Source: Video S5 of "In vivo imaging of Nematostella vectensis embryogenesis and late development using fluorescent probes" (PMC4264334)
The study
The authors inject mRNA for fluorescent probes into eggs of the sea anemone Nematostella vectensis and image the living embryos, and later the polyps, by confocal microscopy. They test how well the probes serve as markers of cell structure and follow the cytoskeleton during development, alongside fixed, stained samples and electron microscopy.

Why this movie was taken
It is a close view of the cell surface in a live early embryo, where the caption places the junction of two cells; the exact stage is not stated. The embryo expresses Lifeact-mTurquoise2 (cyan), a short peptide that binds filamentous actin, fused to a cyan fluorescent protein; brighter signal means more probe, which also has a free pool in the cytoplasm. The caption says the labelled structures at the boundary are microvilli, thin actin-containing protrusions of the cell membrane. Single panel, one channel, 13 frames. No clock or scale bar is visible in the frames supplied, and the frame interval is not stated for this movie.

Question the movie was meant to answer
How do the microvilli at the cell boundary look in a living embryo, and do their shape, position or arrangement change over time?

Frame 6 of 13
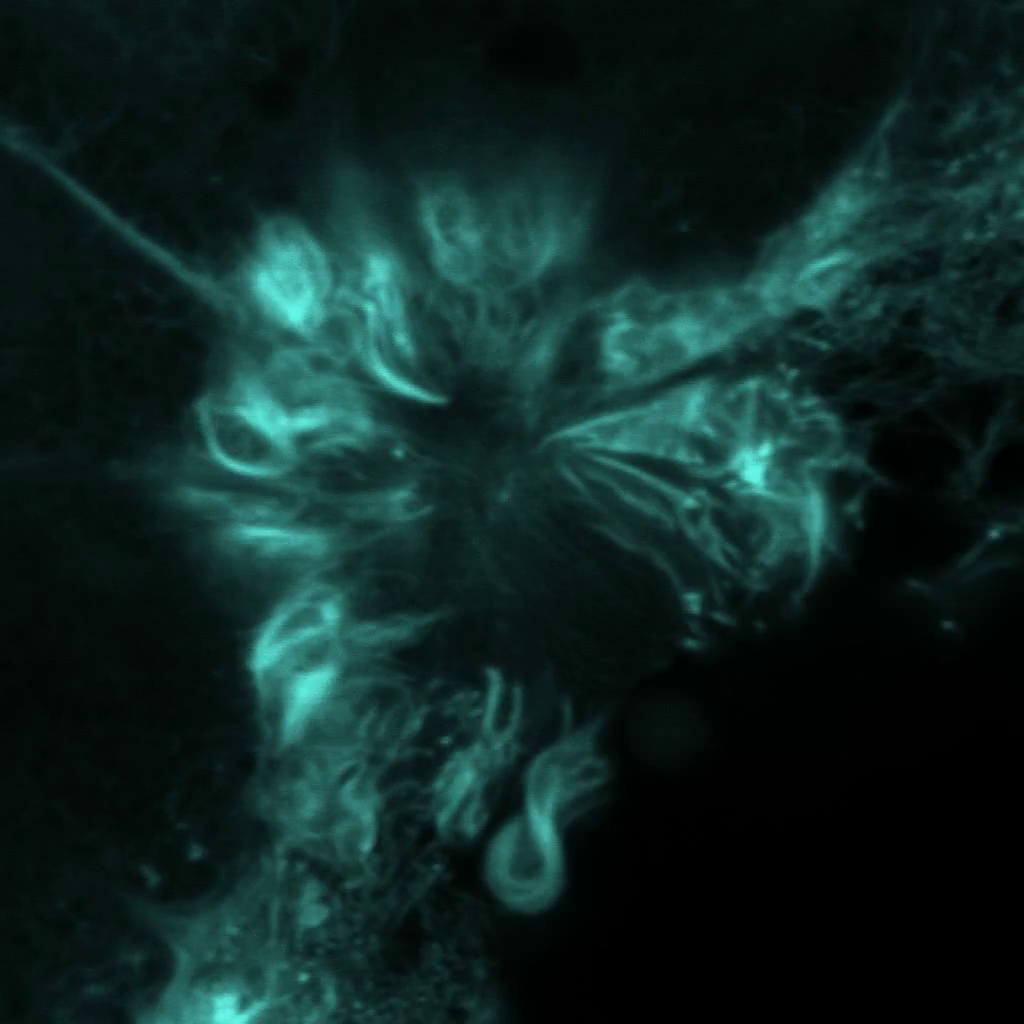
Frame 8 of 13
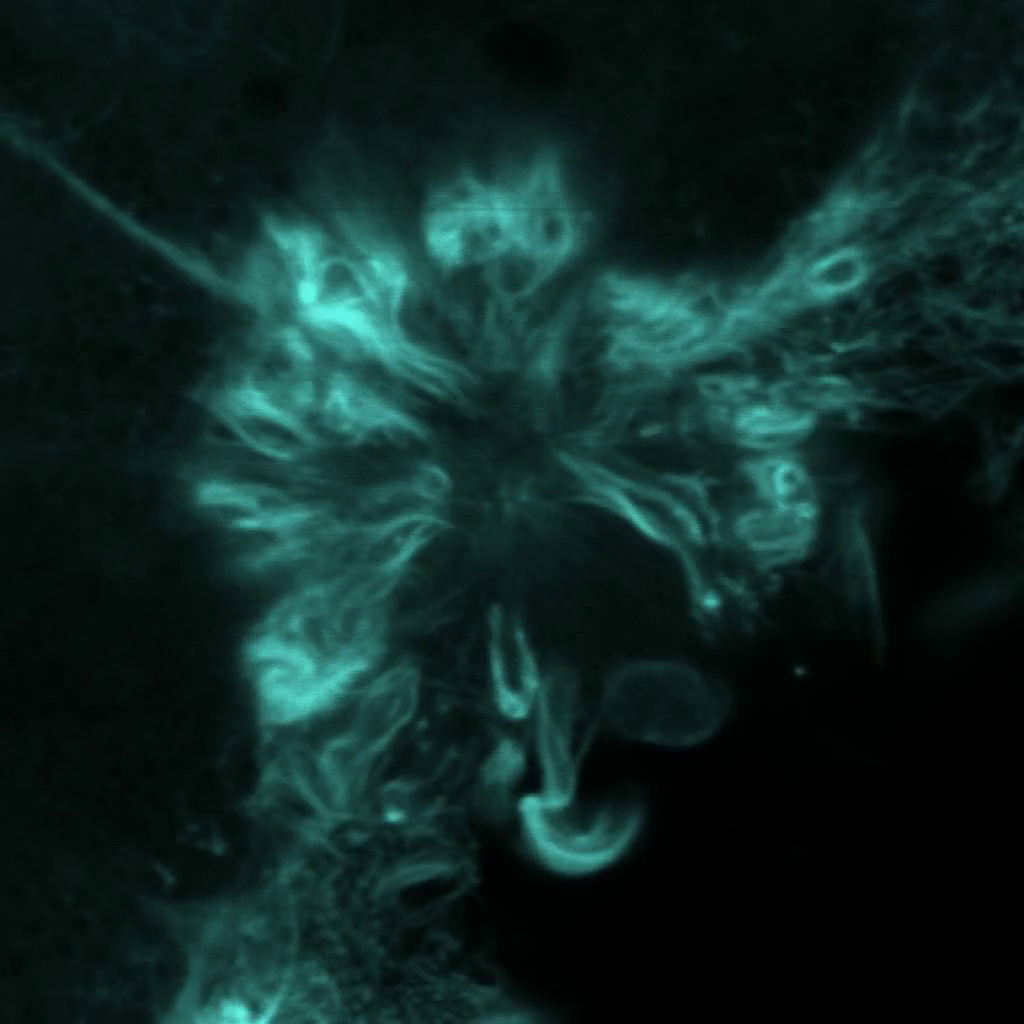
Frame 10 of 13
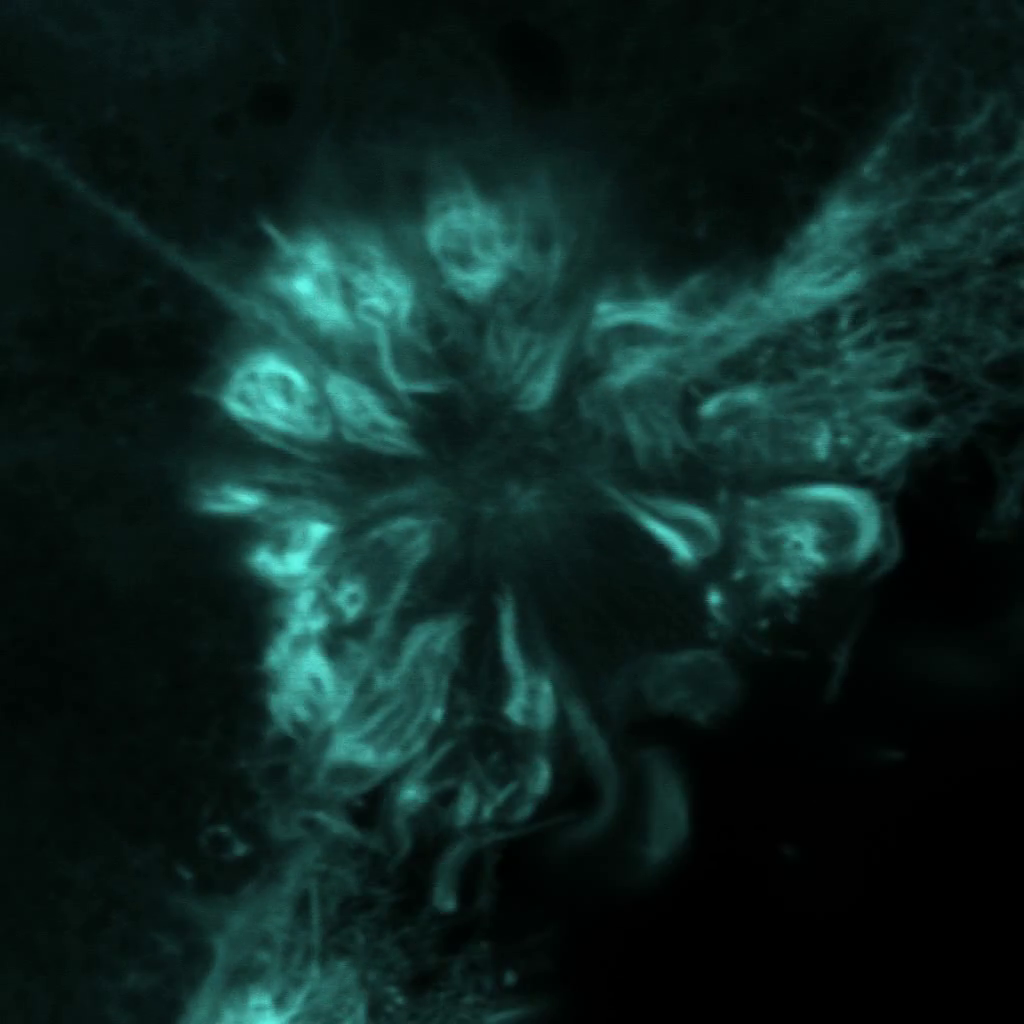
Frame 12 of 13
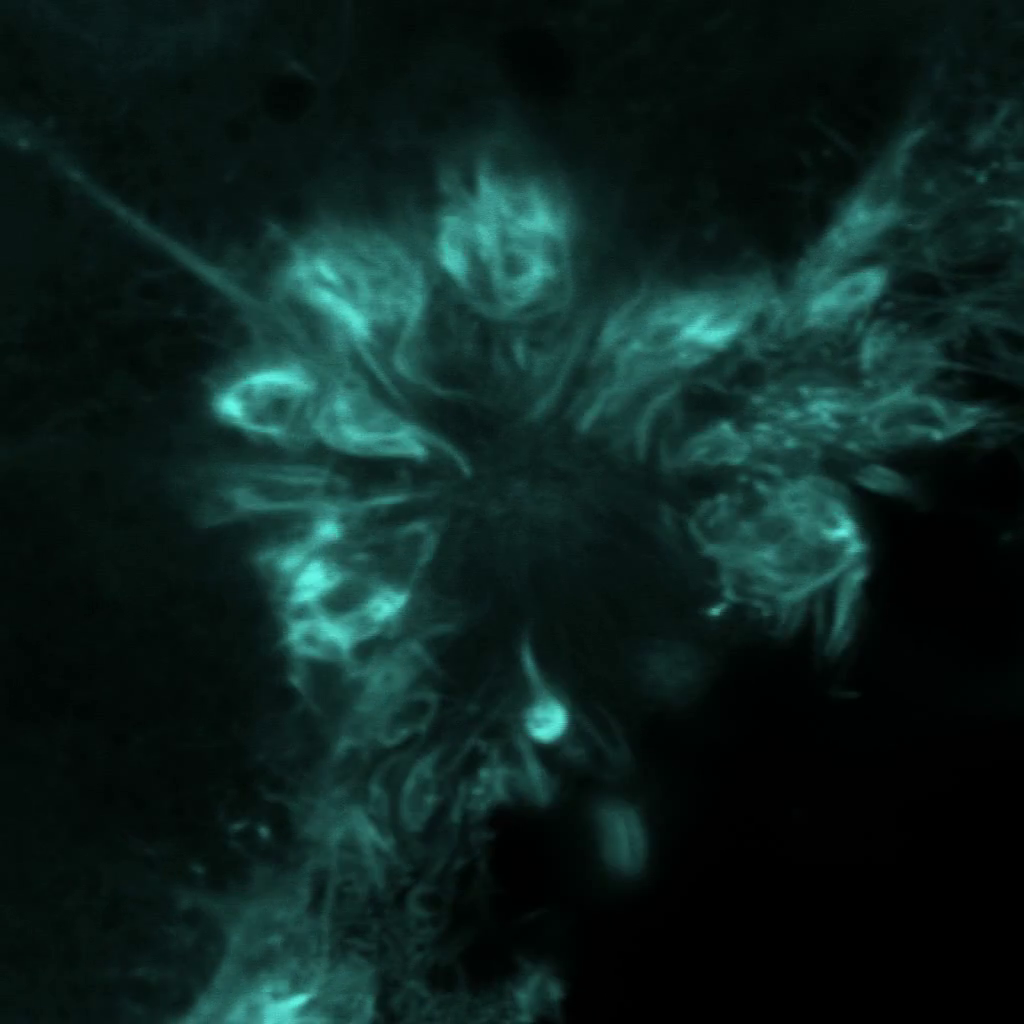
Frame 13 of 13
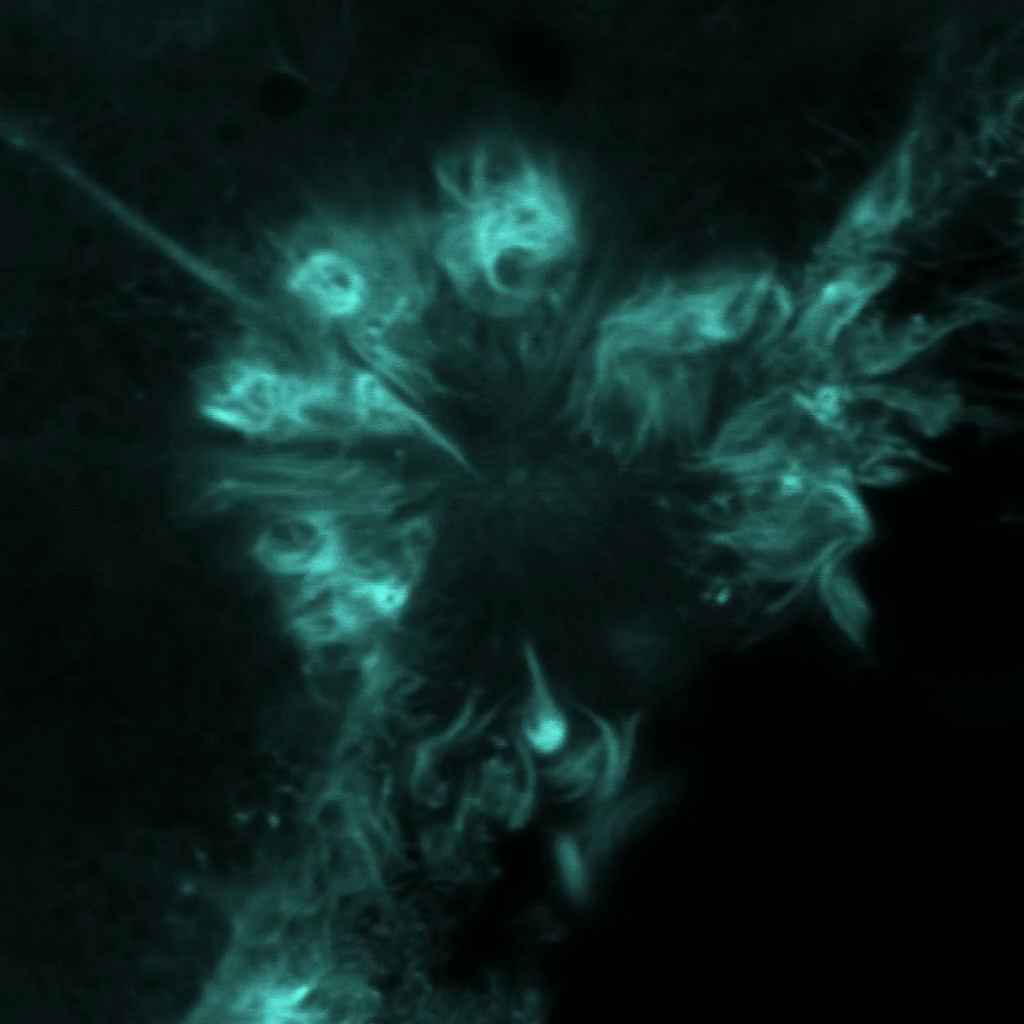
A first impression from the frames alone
A tuft winds up from a teardrop into an actin-dense ball on a thin stalk without an obvious gain in total actin signal. Frames: the tuft is a tapered teardrop in frame 11, a compact ball on a thin stalk in frame 12, and a similar ball with a small notch in frame 13. The earlier measurement had the head gaining about half again as much Lifeact signal, the neck losing about half, and the total hardly changing. Knowledge: twist in actin cores can coil the filopodia of cultured cells. Inference: existing filaments may be wound or retracted into the head, so a microvillar tuft could be torsionally driven. It lies beside open space, so crowding by neighbouring tufts is a weak explanation. Tilt along the optical axis could give a similar outline.

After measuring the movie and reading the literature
A microvilli tuft curls or turns into a ball
In a live sea anemone embryo, one tuft of actin-filled surface fingers changes over a few frames from a hooked finger to a bright ball on a thin stalk; a single optical slice cannot tell whether it curled up or just turned, and no winding was seen.

The decisive test, a z-stack through the tuft, does not exist, so this report supports a shape change in one tuft and no mechanism.

Early Nematostella embryos carry tufts of actin-filled microvilli, and in this movie they bend, hook and loop from frame to frame. The flagged tuft lies beside open space. It is a U in frame 8, a finger with a bright end in 9, a hooked stalk in 10, a teardrop in 11, a ball on a thin stalk in 12 and a notched ball in 13. The first reader's shapes are real, but the curl began before frame 11. Template matching supports the tuft's identity from 11 to 13 and less firmly before. Saturation, gain change, drift and repeated frames are excluded for these frames.

From 11 to 12 the head gains about 1.3-fold however it is measured. The other two numbers are less secure. With a mask drawn on the tuft, the neck loses 37 to 61% and the total changes by 2% or less. With a plain tracked window, the rest loses only 15% and the total rises 10 to 11%. By frame 13 the masked total has dropped 9 to 15%. Nor is the pattern rare: a head gain of at least 1.2-fold with a 15% loss elsewhere occurs in 7 of 160 windows tracked forward and 10 of 156 backward, this tuft among them. The claim that existing actin was wound into the head is therefore not shown.

Two ordinary readings remain about equal. The tuft may have curled further: a neighbour has a ring-shaped hooked end in frame 5 and a loop in 6, and the ball contains a C-shaped band. Or it may have turned relative to the section: compact blobs with no in-plane stalk occur in frames 3, 4 and 9, which shows that tufts crossing the plane look like balls. Sharp edges and a stable stalk in 12 and 13 argue against simple defocus, but not against turning. Twist in actin cores is known for cultured filopodia and softer bundles bend in growth cones; nothing here distinguishes these.

The sequence was seen once, in 1 tuft of 1 embryo. None of 5 other movies shows it, and only Video S4 has nearly enough detail, with one brief hook.

The paper already says that these microvilli swirl erratically and cites this movie. It neither describes nor explains the ball, and Figures 2 to 5 show no tuft over time. What is left as new is one descriptive example, of low interest until it is imaged in volume.

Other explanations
1. Turn or section change of a bent tuft, about 37% (inside the 75% above). For: single plane; stalkless blobs in frames 3, 4, 9; new fine filaments around the ball in 12-13; total change depends on mask. Against: head and stalk stay sharp in 12 and 13 and the template match for 12-13 is 0.94.
2. Self-driven twisting of actin cores, about 8%. For: known in filopodia (PMC8960877). Against: no handedness, rotation or finger path can be followed; this is a bundle of many fingers.
3. Retraction into a swollen head, or local actin assembly in the head, about 12%. For assembly: plain-window total +10-11%. Against: masked total +1/-2%. Not excluded either way.
4. Bleb-like or stress response, about 5%. For: a dim, thin-walled bleb lies beside the tuft in frames 7-9. Against: the ball is filled, bright and textured.
5. Saturation, gain, drift or repeated-frame artefact: excluded for 11-13.

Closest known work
PMC4264334 (source, opened): same movie; reports erratic swirling of microvilli but not this ball.
PMC8960877 (nearest mechanism paper, opened): filopodia of cultured cells rotate, buckle and coil through twist in the actin shaft, with myosin V and X implicated. Same: Lifeact-labelled protrusions that bend and coil. Differs: single filopodia, z-stacks and tracking, cultured cells, not a tuft of embryonic microvilli.
PMC9068697 (opened): growth-cone filopodia bend at the transition between cofilin-rich base and fascin-rich tip; a non-torsional route to bending; no ball.
PMC5736583 (abstract only): growth-cone filopodia show left-helical motion with retraction and right-screw rotation.
Searches found no other live account of Nematostella microvilli.
Left as new: only the description of one tuft passing from hooked finger to stalked ball.

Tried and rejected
Constant total as evidence of conserved actin: rejected, because it depends on the mask (a check versus 33), about 40% of windows keep their total within 10% (51% with the simpler measure), and one plane is not the whole tuft. A search for further teardrop-to-ball events: 5 other compact blobs, none such a sequence. Saturation, gain, drift, repeats: rejected for 11-13. Handedness: not attempted, fingers cannot be followed. Repeat in other movies: 0 of 5, not a fair test.

